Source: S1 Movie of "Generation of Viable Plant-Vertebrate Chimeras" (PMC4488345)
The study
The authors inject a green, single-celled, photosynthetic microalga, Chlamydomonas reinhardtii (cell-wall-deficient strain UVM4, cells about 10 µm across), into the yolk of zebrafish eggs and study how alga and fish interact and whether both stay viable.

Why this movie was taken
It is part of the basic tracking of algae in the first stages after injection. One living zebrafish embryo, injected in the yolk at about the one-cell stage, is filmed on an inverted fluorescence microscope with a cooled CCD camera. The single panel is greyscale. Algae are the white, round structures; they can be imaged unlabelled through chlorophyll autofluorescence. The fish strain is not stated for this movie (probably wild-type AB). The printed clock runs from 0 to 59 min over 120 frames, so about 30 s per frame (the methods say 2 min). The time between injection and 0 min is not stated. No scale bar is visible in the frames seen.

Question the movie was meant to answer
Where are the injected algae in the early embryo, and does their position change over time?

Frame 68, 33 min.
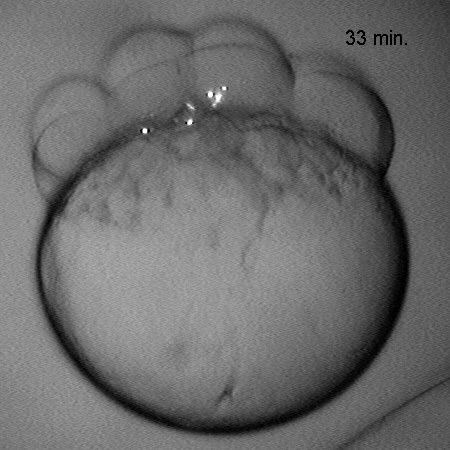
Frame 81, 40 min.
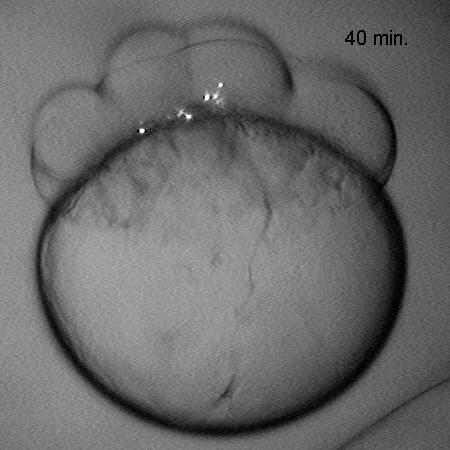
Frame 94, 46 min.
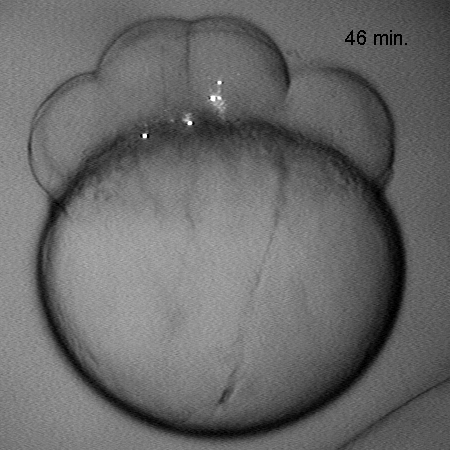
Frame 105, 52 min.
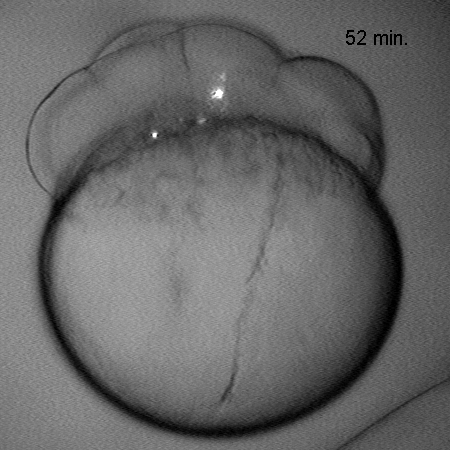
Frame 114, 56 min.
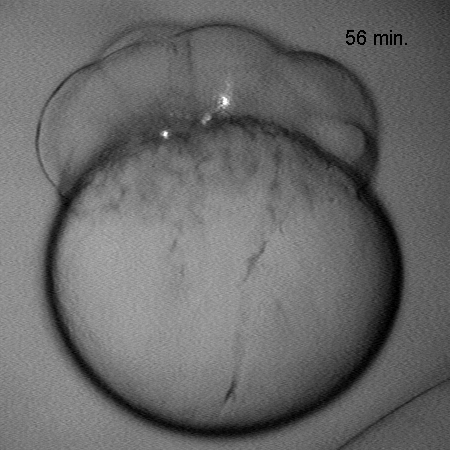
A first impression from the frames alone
The cluster stretches into a vertical column in the blastoderm, then compacts and sinks. Seen: from about 40 to 46 min the compact cluster becomes a column about 60 µm tall with a sharp alga at the top and speckled haze below. Its centre rises to about 50 µm above the yolk outline near 50 min, then it shortens and sinks. The lone alga at the yolk boundary does not follow. Established: early blastomeres are open to the yolk at their base. Inference: cytoplasm flowing up into one cell could shear the cluster, or the algae may be drawn out along a cleft or cell surface. If inside a cell, this would be the delivery of foreign cells of about 10 µm from yolk to blastomere by the embryo's own flow.

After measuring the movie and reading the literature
Algae spread vertically as the yolk surface drops
In one dividing zebrafish egg, a small clump of injected algae spread into a vertical line, once in the three times it sank, largely because the lower algae dropped together with the yolk surface while the top one stayed put, and its later "compaction" is mostly loss of focus.

A zebrafish egg divides only in its cap of cytoplasm, and its first cells stay open to the yolk below. A few algae injected into the yolk already sit at the base of that cap. Is the clump drawn up into one cell as a column?

The limits come first. This is one embryo and one column. The pattern I favour occurred in one of three descents. Depth, membranes and flow cannot be measured from this film.

The elongation is real. Clump and haze grow from 25 to 43 pixel rows between frames 70 and 94, roughly 50 to 80 µm if the yolk is 0.7 mm wide. It starts before the stated time.

Most of it does not come from pulling at the top. From frame 76 to 91 the top alga moves 0.1 px, while the two lower algae fall 7 px, the lone alga at the yolk boundary 8 px, and the boundary 10 to 13 px. Six of seven column bands agree that the boundary falls, though one of the six is contaminated by the clump. About a third of the stretch came earlier, partly while the top was rising, so an upward pull is not excluded. Everything rises together only after frame 91.

The lone alga follows the descent and part of the rise, contrary to the first reading. It does not follow the final sinking, when the clump falls 15 px and it falls 1.

The later 'compaction' is mostly optics: the top alga keeps its distance but fades and widens. The sinking is genuine.

Rises recur. The clump turns upward at frames 14, 52 and 88, near furrows first seen at 15-16, 56-57 and 94-95, three of three rounds. But in the other two descents the top fell with the rest, so the stretch itself is not a regular event.

I infer, at about 45%, that the lower algae rode down with the yolk boundary while a higher one did not. Local tumbling is the main rival: three algae fit a rigid triangle. Whole-embryo rotation is unlikely but not excluded. Whether the algae are inside a cell is untested here.

The paper already claims delivery to blastomeres, supported by a different, fixed embryo, and prints this column in Fig 2B without comment. Lipid droplets also move toward the animal pole at this stage, with states weakly tied to cleavage. What remains new is one small measured stretch and the timing of three rises. Beads beside algae, imaged in depth with a membrane marker, would decide it.

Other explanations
1. Local tumbling of the clump (about 25%). For: the three sharp cluster algae fit a rigid triangle to 0.2 px with 20-43 degree turns and +/-11 px depth; three points give little power. Against: lower algae fall in step with the lone alga and boundary.
2. Upward cytoplasmic flow shearing the clump, the original reading (about 15%). For: the top rose 2.6 px as the lower alga fell 1.5 in frames 70-76, and the cluster rises more than the boundary in all three rises. Against: the top moved 0.1 px in frames 76-91, when most of the gain occurred. Flow was not measured.
3. Whole-embryo rotation (about 8%). Against: unbounded five-alga fits need depths of -143 to +93 px although the algae share focus; with +/-15 px depth and 10 degrees the residual is 0.93-1.46 px. For: residuals are still small, one of the five spots is a changing clump, and after frame 96 the lone alga drifts about 20 px right, so turning may contribute to the late phase.
4. Algae drawn along a cleft or membrane (about 7%). For: Fig 3 shows rows of algae beside and on cell borders. Against: the column is to one side of the visible partition. Membranes parallel to the image plane cannot be seen.
Focus change explains the apparent compaction, not the separating sharp spots.

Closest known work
Nearest: PMC4488345 (source; passages and all figures opened): same embryo, transport to the animal pole, algae reported intracellular at 16 cells. Left as new: one measured stretch with its base following the yolk boundary, and a rise timed near each of three divisions.
PMC4650301 (opened in part): lipid droplets move from the yolk-blastodisc interface to the animal pole, with states weakly coupled to cleavage, depending on actomyosin; intermittent cytoplasmic streaming is discussed. Same: animal-ward particle movement and a cleavage-linked periodicity. Differs: native sub-cellular droplets; no injected cells or descent with the yolk boundary in the passages read.
PMC3080389 (opened in part): cyanobacteria injected into one-cell zebrafish are later found inside cells. Same: foreign photosynthetic cells in embryo cells. Differs: bacteria, no cleavage-stage tracking in the passages read.
PMC5498032 (opened in part): myosin-1 inhibition alters blastodisc shape and lipid droplets at 1-8 cells; background only.
Recalled, not tested: zebrafish ooplasmic segregation and axial-streamer work, not returned by the searches.

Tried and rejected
Splice check: one step at frames 19-20 (18.0 against about 6), a brightness change well before this event. Rigid fits, free and bounded: cannot reject local tumbling, disfavour whole-embryo rotation. Repeat test of the mechanism on all descents: came out 1 of 3 and lowered the probability. A ratchet over cycles was dropped. Column height after frame 96 is unreliable because haze and noise enter the mask. Automated partition, streamer and vegetal-mark positions jumped between features and were not used. Checks failed and were redone (16, 37). All sampled frames have saturated pixels, so algae were not counted by brightness.
Tests the claim needs and that cannot be run: depth stacks with a membrane marker, flow measurement in the cytoplasm, inert-bead control, further embryos.

